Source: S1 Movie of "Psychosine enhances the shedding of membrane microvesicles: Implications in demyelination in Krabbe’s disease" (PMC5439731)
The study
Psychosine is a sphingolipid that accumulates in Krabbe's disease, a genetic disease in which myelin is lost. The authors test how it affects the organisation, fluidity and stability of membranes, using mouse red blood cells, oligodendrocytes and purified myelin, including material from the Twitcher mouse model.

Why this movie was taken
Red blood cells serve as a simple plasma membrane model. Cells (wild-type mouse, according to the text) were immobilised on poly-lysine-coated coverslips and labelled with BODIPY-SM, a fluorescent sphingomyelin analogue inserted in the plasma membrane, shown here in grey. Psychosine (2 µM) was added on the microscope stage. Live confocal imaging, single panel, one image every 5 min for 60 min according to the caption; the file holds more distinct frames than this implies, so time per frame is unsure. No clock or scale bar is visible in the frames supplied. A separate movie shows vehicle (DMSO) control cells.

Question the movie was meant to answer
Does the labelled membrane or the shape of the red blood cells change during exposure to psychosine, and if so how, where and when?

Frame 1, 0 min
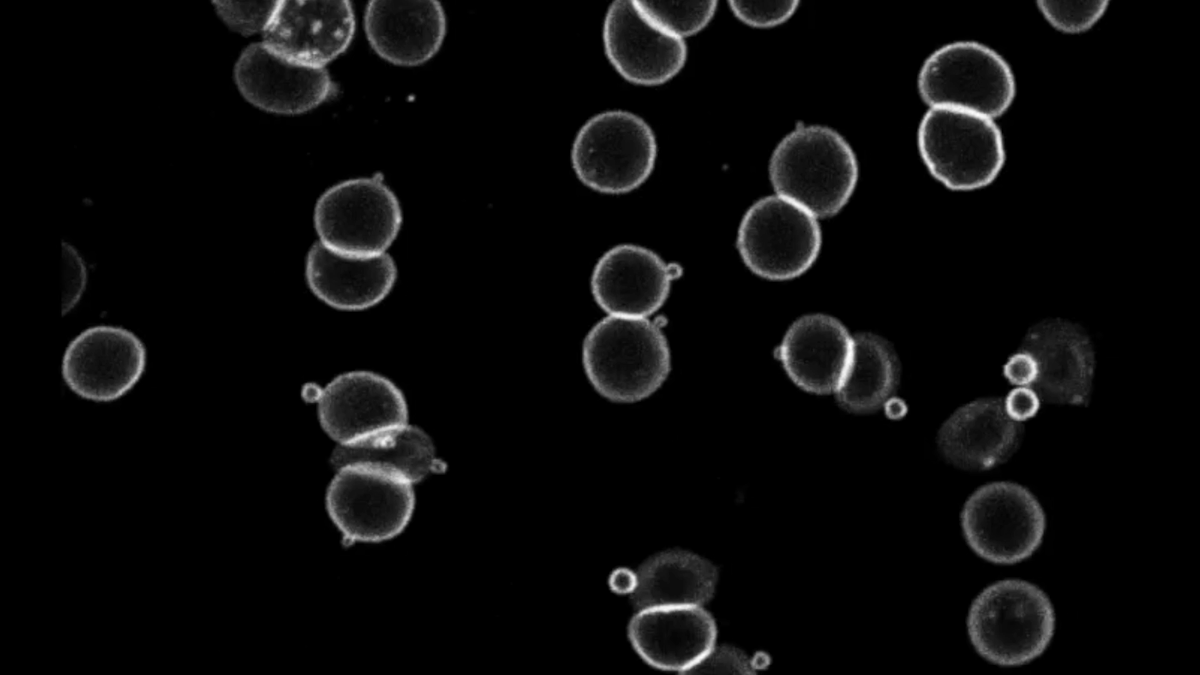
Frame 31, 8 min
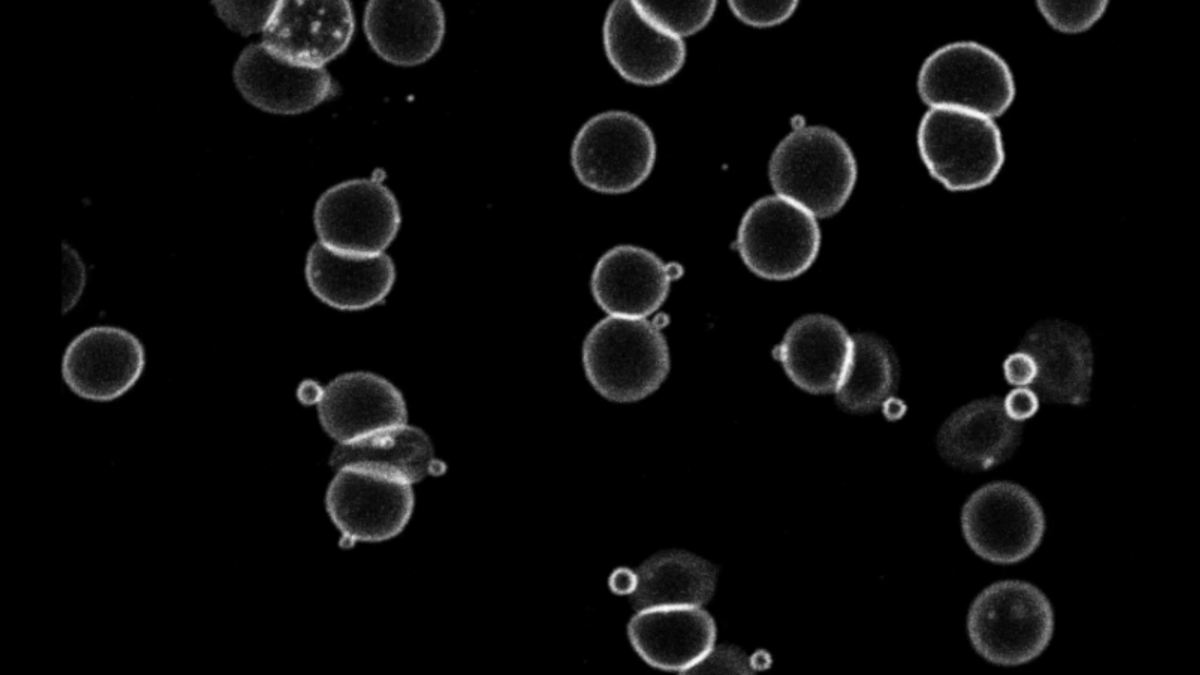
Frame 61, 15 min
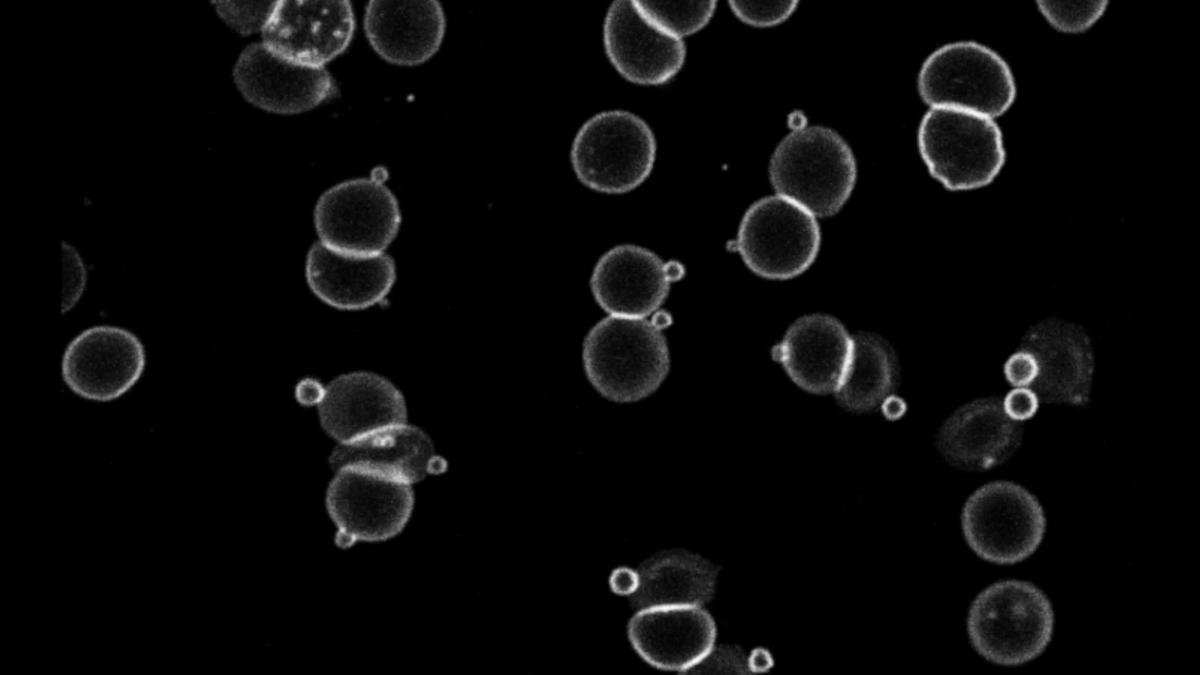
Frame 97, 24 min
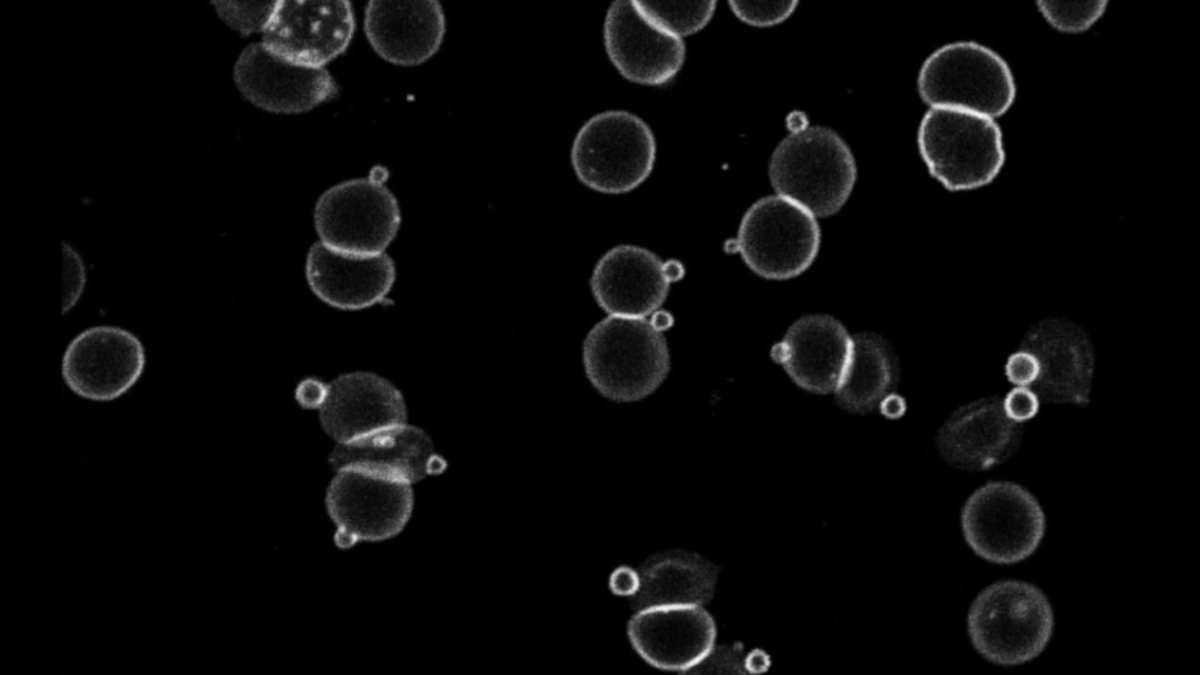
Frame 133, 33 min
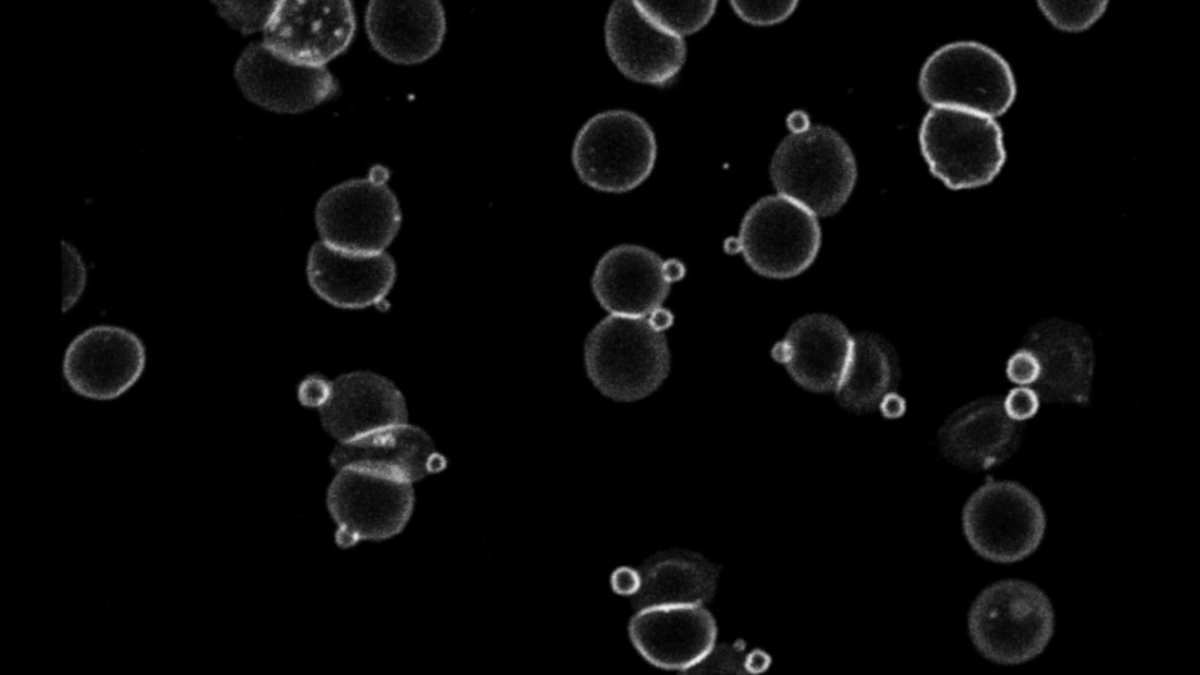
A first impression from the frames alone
Parent rims lose BODIPY-SM far faster than bud area can explain, while buds stay bright. Seen: the upper cell of the stack starts with a crisp rim and becomes a hazy disc by about 10–15 min, while its vesicle stays or becomes brighter. Other budded cells fade similarly, and unbudded cells fade less. Geometry: a spherical bud a quarter of the parent's width holds only about 6% of the parent's area. Moving area at constant label density therefore cannot remove around half of the rim signal. Inference: labelled sphingomyelin may be enriched in buds, or label may leave the parent by loss, internalisation or quenching in a way linked to budding. The change could also be geometric, if a parent that rounds up or tilts presents an oblique wall to the plane. Selective sorting would make this more than mechanical blebbing.

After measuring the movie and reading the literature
Fading red cell outlines: bleaching and probably focus
In one movie, all seven red blood cells with growing buds lost their bright outline faster than the smooth cells did, but much of the loss is shared bleaching and the outline also blurs, so a single-plane movie cannot show that the lipid label moved selectively into the buds.

What is missing comes first. There is one focal plane, one dye and no haemoglobin signal, so label per parent, sorting and lysis could not be tested directly.

Red blood cells labelled with BODIPY-SM grow micrometre-sized buds in this movie. The first reader saw parent outlines fade faster than bud area could explain and suggested that label enters the buds selectively or is lost.

The faster fading is real. In 7 of 7 budded cells the rim band fell below that of every one of 6 smooth cells, and the difference survives correction for position in the field. Its size was overstated: smooth cells lost 25-44% of their rim peak. The last five images replay earlier ones.

Two tests speak against strongly depleted parents. Rims broadened in 7 of 7 budded cells, more than in any smooth cell. The haze inside, from membrane above and below the plane, was not lower than the smooth range in any of the seven. Haze follows dye in the 20 switching vehicle cells, but usually less than the rim does, so it is a diluted reporter.

Two results speak against a purely optical account. The integrated in-plane signal is lower in budded cells (p=0.001 after position), which simple wall tilt would not give. Rim loss also follows bud area gain in seven cells (rho -0.82, p=0.023). Either the contour leaves the focal plane as the cell changes shape, or some label leaves. I favour bleaching and optics as the main part, at about 60%, with real transfer alongside.

Buds start at 0.65-1.2 times parent brightness and become relatively brighter mainly because parent rims fall. The largest bud gains about 10% of parent label against a corrected loss of 26-37%; other cells close or miss the budget depending on the reference.

The vehicle movie shows no strong rim loss, but its buds are few and small. There, 20 of 24 cells switch singly to 2.5-7.1 times brighter rims. Haemoglobin quenching makes lysis plausible. Buds are on 5 of 20 switched and 0 of 4 dim cells, too few to establish a link.

The paper shows bright vesicles beside dim parents in Fig 5B, apparently this field but labelled 5 uM rather than 2 uM, and measures no partition. The FRAP figures do not address it. A review reports no SM enrichment in stored red-cell microvesicles.

Verdict: rim fading confirmed in one movie, size overstated; selective sorting unproven; low interest.

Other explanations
1. Selective sorting of BODIPY-SM into buds, about 15%. For: late bud/parent peak up to 3.2; dose relation with bud area in 7 cells. Against: ratio 0.65-1.2 at the start when rims are sharp; 0 of 7 haze values below the smooth range; vehicle buds near rim brightness. Enrichment under about 2 fold is not excluded.
2. Other loss of parent label (shedding, internalisation, quenching), about 15%. For: lower integrated signal in budded cells. Against: haze; no new internal puncta seen in A1; contacts stay bright.
3. Focus drift or field tilt unrelated to budding, about 10%. For: fading varies with x (rho 0.53-0.63) and I2 broadens without a large bud. Against: group effect survives x correction and neighbouring cells differ.
4. Haemoglobin quenching of the parents, under 5%: lysis predicts abrupt brightening, not slow rim fading.

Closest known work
Nearest: PMC5439731 (source, opened): same cells, probe and buds; does not measure label in bud against parent.
PMC5487352 (passages opened): human red cells, BODIPY-SM; lipid domains as vesiculation sites on storage, SM domains at low curvature. No bud-against-parent fading in the passages read.
PMC6164003 (passages opened): review; SM not enriched in microvesicles of stored red cells. Other trigger and size.
PMC7350142 (passages opened): stored red-cell EVs enriched in ceramide and two lysophospholipids.
PMC3046177 (passages opened): BODIPY-lipid domains on erythrocytes, no budding budget.
PMC2582953 (opened): haemoglobin quenches fluorophores emitting below 600 nm; calcein, not a lipid probe.
PMC10097772 (abstract only): sudden contraction and haemoglobin ejection on hemolysis.
Left as new: only the unreported rim loss and broadening in 7 of 7 budded cells of one movie, cause unresolved.

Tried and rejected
Late frames as independent data: replay. Radius change (rho 0.30, p=0.25) and initial brightness (p=0.12) as predictors of fading: no clear relation. Specks as bleaching standards: one fell to 0.67, one rose. Automatic ring detector for control buds: neighbours enter it. D2's first bud fit was invalid and its start set to zero. Simple wall tilt as full explanation: dropped, because the integrated signal falls.

